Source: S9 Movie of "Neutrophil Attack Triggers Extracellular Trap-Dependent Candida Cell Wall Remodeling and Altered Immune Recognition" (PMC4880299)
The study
The authors incubate hyphae of the fungal pathogen Candida albicans with mouse bone-marrow neutrophils, and also infect mice, to study what happens to the fungal cell wall and its recognition by immune receptors when neutrophils meet the fungus.

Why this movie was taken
It follows the chitin synthase Chs3 in live hyphae in an imaging dish with neutrophils and Calcofluor white. The strain carries a Chs3-YFP fusion and was not streptavidin-labelled. Single merged panel: DIC in grey; blue, Calcofluor white (stains chitin; the authors treat it as selective for new chitin fibres in live cells); green, presumably Chs3-YFP. Neutrophils carry no added label. Binning 2x2. The caption gives two-minute intervals; the printed clock runs from 0 to about 56 min over 21 frames, averaging about 2.8 min per frame, so some frames may be missing from the file. A scale bar is drawn, but its length is not stated for this movie. One of 11 timelapses.

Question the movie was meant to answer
Where are Chs3-YFP and Calcofluor white signal in hyphae kept with neutrophils, and does either distribution change with time?

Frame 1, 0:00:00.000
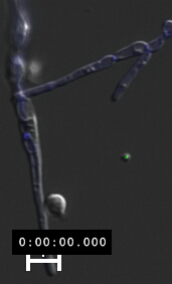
Candida albicans grows here as hyphae: chains of walled compartments that extend at the tip and are divided by septa. The wall is a load-bearing mesh of β-glucan and chitin beneath an outer mannoprotein layer that partly masks the glucan from immune receptors such as Dectin-1. Chs3, a membrane-embedded synthase, makes most of the wall's chitin and the chitin ring at division sites; in undisturbed hyphae, chitin is deposited mainly at growing tips and septa (PMC4557417). Neutrophils attack hyphae too long to engulf from outside, with oxidants and granule enzymes. The experiment asks whether that attack redirects Chs3 and new chitin to other sites.

At the start, Calcofluor picks out chitin most strongly in a spot on the main hypha and at junctions between compartments of the side filament, as expected of septa, with only faint staining along the lateral walls. A granular body with a clear rounded outline lies along the main hypha between that spot and the side filament; its bulk lacks Calcofluor, so it is probably a neutrophil already spread on the wall rather than a fungal compartment. No clear Chs3-YFP stands out within the hyphae; the one distinct point lies on a small detached particle, so it cannot be assigned to hyphal Chs3. A round, Calcofluor-negative cell touches the main hypha, probably a neutrophil though rather small for one, and another blurred body sits by the upper hypha. No wall response is evident yet at the contacts.

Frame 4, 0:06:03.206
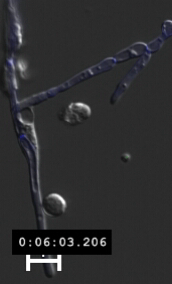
Neutrophils are patrolling and gripping the hyphae, but the fungus has not visibly redirected wall synthesis. A Calcofluor-negative cell appears beside the short branch at about 4 min and, if it is the same cell, has travelled roughly three cell lengths by 6 min. That speed and its ruffled, asymmetric shape fit an actin-driven, migrating neutrophil. The round cell on the main hypha is of similar size and stays attached, strengthening its identification as a neutrophil.

The spread neutrophil below the side filament now shows a large clear compartment lying wholly beside the Calcofluor-stained wall, with granular material beneath it, so it sits outside the fungus and spans the angle between the two filaments. Here the hypha bends and the filament's base shifts, mostly in the last two minutes, while its far end barely moves. Neutrophil traction is a plausible cause.

Chitin staining remains strongest at the same septum-like sites, and no Chs3-YFP patch appears at these contacts.

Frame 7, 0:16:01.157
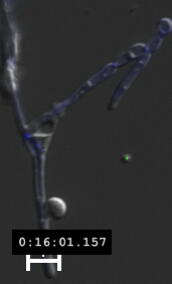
The neutrophil wedged between the main hypha and the side filament is now mechanically rearranging the fungus, and chitin staining starts to change where the hypha bends. The filament's base slides toward the bright Calcofluor spot on the hypha, with most of the travel done by 12 min, and the hypha kinks there. The spacing of septum-like marks barely changes, so the walls bend and pivot without obvious stretching. The apparent branch point moves relative to those marks, so the filament is probably resting against the hypha, not fused to it there.

The neutrophil's clear compartment flattens into a wedge, and its ruffled margin spreads along the filament, consistent with actomyosin pulling during attempted engulfment. The migrating neutrophil reaches the round cell at 8 min and is gone by 12 min, while the round cell stays attached without spreading.

A second Calcofluor patch appears just below the kink at 8 min, beside the gripping neutrophil, and enlarges at the same place at 12 and 16 min despite focus changes. That persistence fits local chitin exposure or deposition beginning as the hypha bends. Hyphal Chs3-YFP still shows no distinct patch.

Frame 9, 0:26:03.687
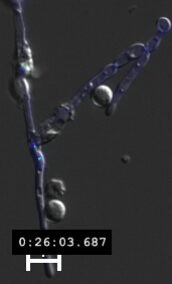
The attacked main hypha now shows redirected wall synthesis more convincingly. By 20 min Calcofluor forms a denser, elongated patch through the kink beside the gripping neutrophil; staining creeps up in all walls, but this stretch has gained about 1.4-fold over the undisturbed side filament since 12 min. Between 20 and 26 min, discrete Chs3-YFP puncta appear in and just below this patch, where the hypha looks slightly swollen. The kink was equally sharp in DIC at 12 and 20 min without puncta, so focus alone is an unlikely cause. Chitin staining detectable before the puncta could mean exposed older chitin or Chs3 initially too dim to display. Damage may relocate existing synthase in vesicles; Chs3 is controlled mainly after transcription (PMC2271054), which would suit a response this quick.

A granular cell on the upper hypha also coincides with Calcofluor and hazy signal in the YFP channel, but neutrophil autofluorescence could contribute there.

The kink has partly straightened, suggesting altered traction, while the neutrophil's ruffled margin now collars the side filament near a septum-like mark. That filament shows no Chs3 puncta, so contact alone does not produce them everywhere. More neutrophils have arrived, one lodged between the filament's arms.

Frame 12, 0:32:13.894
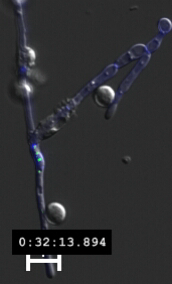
The main hypha keeps concentrating Chs3 at the injured stretch. The Chs3-YFP puncta dim when focus slips at 28 min, then return in the same swelling by 30 min, larger, and the faint one just below it becomes distinct, so they are not a one-frame artefact. Calcofluor still fills the swelling, consistent with local chitin deposition, probably by synthase held in vesicles or membrane clusters. The hypha's visible end barely advances and carries no Chs3 patch, so growth there may be stalled. A weak YFP-channel speck appears at 32 min where the lower round neutrophil touches the hypha, without a Calcofluor rise.

On the upper hypha, the hazy YFP-channel signal slides off the wall toward the blurred body beside it while the granular neutrophil above compacts, and falls below detection by 32 min although the Calcofluor spot remains. This favours neutrophil autofluorescence over wall-bound Chs3.

The gripping neutrophil extends its ruffles in ridges past the septum-like mark, probably actin-driven advance, yet the side filament still shows no Chs3 puncta. The neutrophil beside the lower round cell has left, probably as the motile cell exiting the field at 30 min.

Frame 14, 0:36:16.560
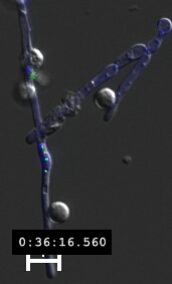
The main hypha slides sideways across the side filament, toward the filament's older end and the gripping neutrophil. It shifts by more than half its own width, mostly between 34 and 36 min, and carries its kink along, so the neutrophil may be pulling it. A rounded end emerges on the hypha's far side by 34 min and is clear by 36 min, but it barely moves itself, so the sliding hypha is uncovering it rather than the tip growing. This confirms that the two fungi cross without fusing, and what I called the filament's base is an overlapped stretch just behind a free, probably apical end. That end shows no Chs3-YFP patch and little Calcofluor, so active growth there looks unlikely.

The Chs3 puncta keep their order and nearly their spacing as the hypha shifts, suggesting the synthase is held locally. The largest dims somewhat, but Calcofluor still fills the swelling.

The gripping neutrophil raises more folds around the septum-like mark, probably actin-driven membrane extension without completed engulfment. On the upper hypha, diffuse YFP-channel signal returns beside the Calcofluor spot, so its earlier disappearance was not lasting. Most of it spreads beyond the wall, still favouring neutrophil autofluorescence, but a small focus touches the wall at that spot and could be Chs3.

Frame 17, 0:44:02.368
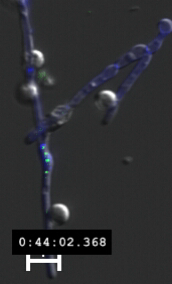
The gripping neutrophil advances along the side filament, then retreats without completing engulfment. Its folds extend beyond the septum-like mark by 38 min, begin drawing back by 40 min and by 44 min give way to a shorter, smoother body ending near the mark. Actin-driven protrusions probably collapsed as the cell contracted; softer focus exaggerates the smoothing. The main hypha has hardly moved since 36 min, so its shift ended before the neutrophil retreated and the hypha did not spring back.

Chs3 stays anchored in the swelling: the puncta keep their order and spacing for eight minutes, so their earlier dimming was not lasting loss. They look brighter at 44 min, but septal Calcofluor and weak specks elsewhere brighten in the same frame, so part of this is optical. Calcofluor in the swelling rises only about as fast as in other walls, fitting a maintained chitin patch rather than a clear further gain. Faint YFP-channel specks at the crossing from 40 min could be early Chs3 recruitment or noise.

On the upper hypha, diffuse signal now lies with a blurred body off the wall, strengthening the case for neutrophil-associated autofluorescence. The small focus touching the Calcofluor spot brightens through 38 and 40 min, possibly Chs3 at a septum, and is not detected at 44 min.

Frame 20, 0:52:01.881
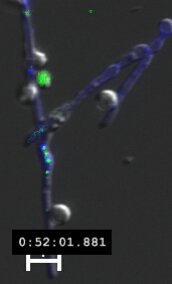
Chs3 remains fixed at the main hypha's swelling, and the gripped end of the side filament may now be responding too. The separate puncta hold position through 48 min, then by 52 min the upper ones join into a nearly continuous cluster over the Calcofluor-rich wall. Continued synthase delivery could do this, but specks, a detached particle and the body beside the upper hypha all brighten in the YFP channel over the same step, so the merging may be partly optical. Fine YFP-channel specks also spread from the side filament's free end through the crossing and under the neutrophil, fading near the septum-like mark. That limit suggests one attacked compartment is affected, by scattered Chs3 or by autofluorescence from damage; Calcofluor there rises no more than in the other walls.

Smaller YFP-channel foci appear elsewhere on the main hypha: again touching the upper Calcofluor spot, at the lower round neutrophil's contact, and near its upper visible end from 46 min. The response may therefore not be confined to the kink.

The body beside the upper hypha brightens from 46 min and is intense and rounded by 52 min. It is probably a dying, autofluorescent neutrophil, although ingested Chs3-YFP remains possible. The gripping neutrophil's folds collapse into lumps, with engulfment still incomplete.

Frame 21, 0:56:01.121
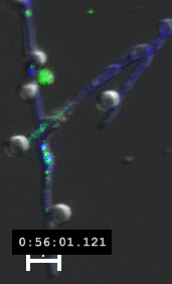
The attacked end compartment of the side filament now fills with YFP-channel signal, from its free end through the crossing and beneath the gripping neutrophil, dropping sharply at the septum-like mark. Background specks and detached particles also brighten, so part of the gain is optical, but the compartment rises far more than the filament just beyond the mark. Its diffuse filling, without a matching Calcofluor rise, fits Chs3 dispersed in vesicles or membranes, or autofluorescence from a damaged compartment, better than an organised site of chitin synthesis. Another neutrophil, probably newly arrived, touches the free end.

On the main hypha, Chs3 still coincides with the Calcofluor-rich swelling. Fainter foci sit at the lower round neutrophil's contact, touching the upper Calcofluor spot and near the upper visible end; the other arm's free end and the main hypha's tip gain faint specks too. The gripping neutrophil flattens into thin remnants, probably from retraction or damage, without engulfing the filament.

Over the movie, Calcofluor brightens about 2.5-fold in walls and septa generally, as dye uptake or imaging changes could produce, but about 4-fold at the kinked stretch. Only there do Chs3 puncta and an expanding chitin patch clearly build up together, suggesting local wall remodelling.

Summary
*Candida albicans* hyphae depend on a chitin-reinforced wall, and neutrophils attack that wall by gripping, pulling and probably secreting oxidants and enzymes. At the start, Calcofluor marked mainly septum-like sites and the hyphae showed no clear Chs3-YFP. Between about 6 and 16 min a spread neutrophil, wedged where two filaments cross, apparently dragged the side filament along the main hypha and kinked it. A second chitin patch appeared below the kink from 8 min and filled it by 20 min; by 26 min Chs3-YFP puncta appeared there in a slight swelling. They held their order as the hypha slid sideways across the filament (mostly 34–36 min), stayed fixed through 48 min and looked merged at 52–56 min, when the whole YFP channel was brighter. The neutrophil advanced folds along the side filament, retreated from about 40 min and ended as thin remnants without completing engulfment. Late YFP-channel signal filled the side filament's attacked end compartment. Stress signalling may direct the response, but the movie does not show the pathway.

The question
Partly answered. Calcofluor begins at septum-like sites (0 min) and gains a patch at the kinked, neutrophil-contacted stretch of the main hypha (first seen at 8 min, dense by 20 min). Staining rises about 2.5-fold in all walls but about 4-fold there, and most of the local excess develops between 12 and 26 min. Chs3-YFP, not evident in hyphae at first, appears there by 26 min and persists to 56 min. Both distributions therefore change, and they coincide there. Elsewhere the link is weak: a small YFP-channel focus touches the upper Calcofluor spot on and off (36–40 and 52–56 min), a faint one recurs at the lower round neutrophil's contact, and the side filament gains late YFP-channel signal without matching Calcofluor. Focus shifts, autofluorescence, a display floor that hides weak signal and late brightening of the whole YFP channel limit quantification. Without a neutrophil-free hypha, this movie cannot show that neutrophils cause the change.

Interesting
1. The Chs3 puncta keep their spacing while the hypha shifts (32–44 min). The synthase may be retained in wall-adjacent membrane domains rather than drifting in vesicles; single AP-2 endocytic patches, which carry Chs3, last only about 25 s in hyphae (PMC6426607), and companion movie S10 shows the membrane-domain protein Sur7 at such chitin sites. Moderately sure; photobleaching recovery with Sur7 as a second marker would test it.

2. The late diffuse signal in the side filament drops sharply at a septum-like mark (56 min). Damage or a Chs3 response may be confined to one compartment; death of the end compartment alone is known in this fungus (PMC4557417). Woronin-body plugging is an unlikely cause, since those bodies are unique to another fungal lineage, the Pezizomycotina (PMC9882315). The boundary is fairly clear, its cause uncertain, and neutrophil coverage ends nearby. An untagged strain would test autofluorescence; propidium iodide would test viability.

3. The visible hyphal ends barely advance in 56 min, the main tip by less than a tenth of the scale bar, although healthy hyphae typically extend many micrometres in that time. Growth may be arrested by attack, with wall synthesis moved from tip to flank, or the ends may have been inactive beforehand. The lack of extension is fairly clear, its cause is not; track tips before and after adding neutrophils, with oxidase-deficient neutrophils for comparison.

4. In companion movie S5, a neutrophil wedged in a bent hypha is followed within 10–20 min by Sytox-positive DNA at the bend. The kink here, between 6 and 20 min, looks similar, so an extracellular trap may have helped trigger the response. This is a guess, because no DNA dye was present; adding one, or DNase, would test it.

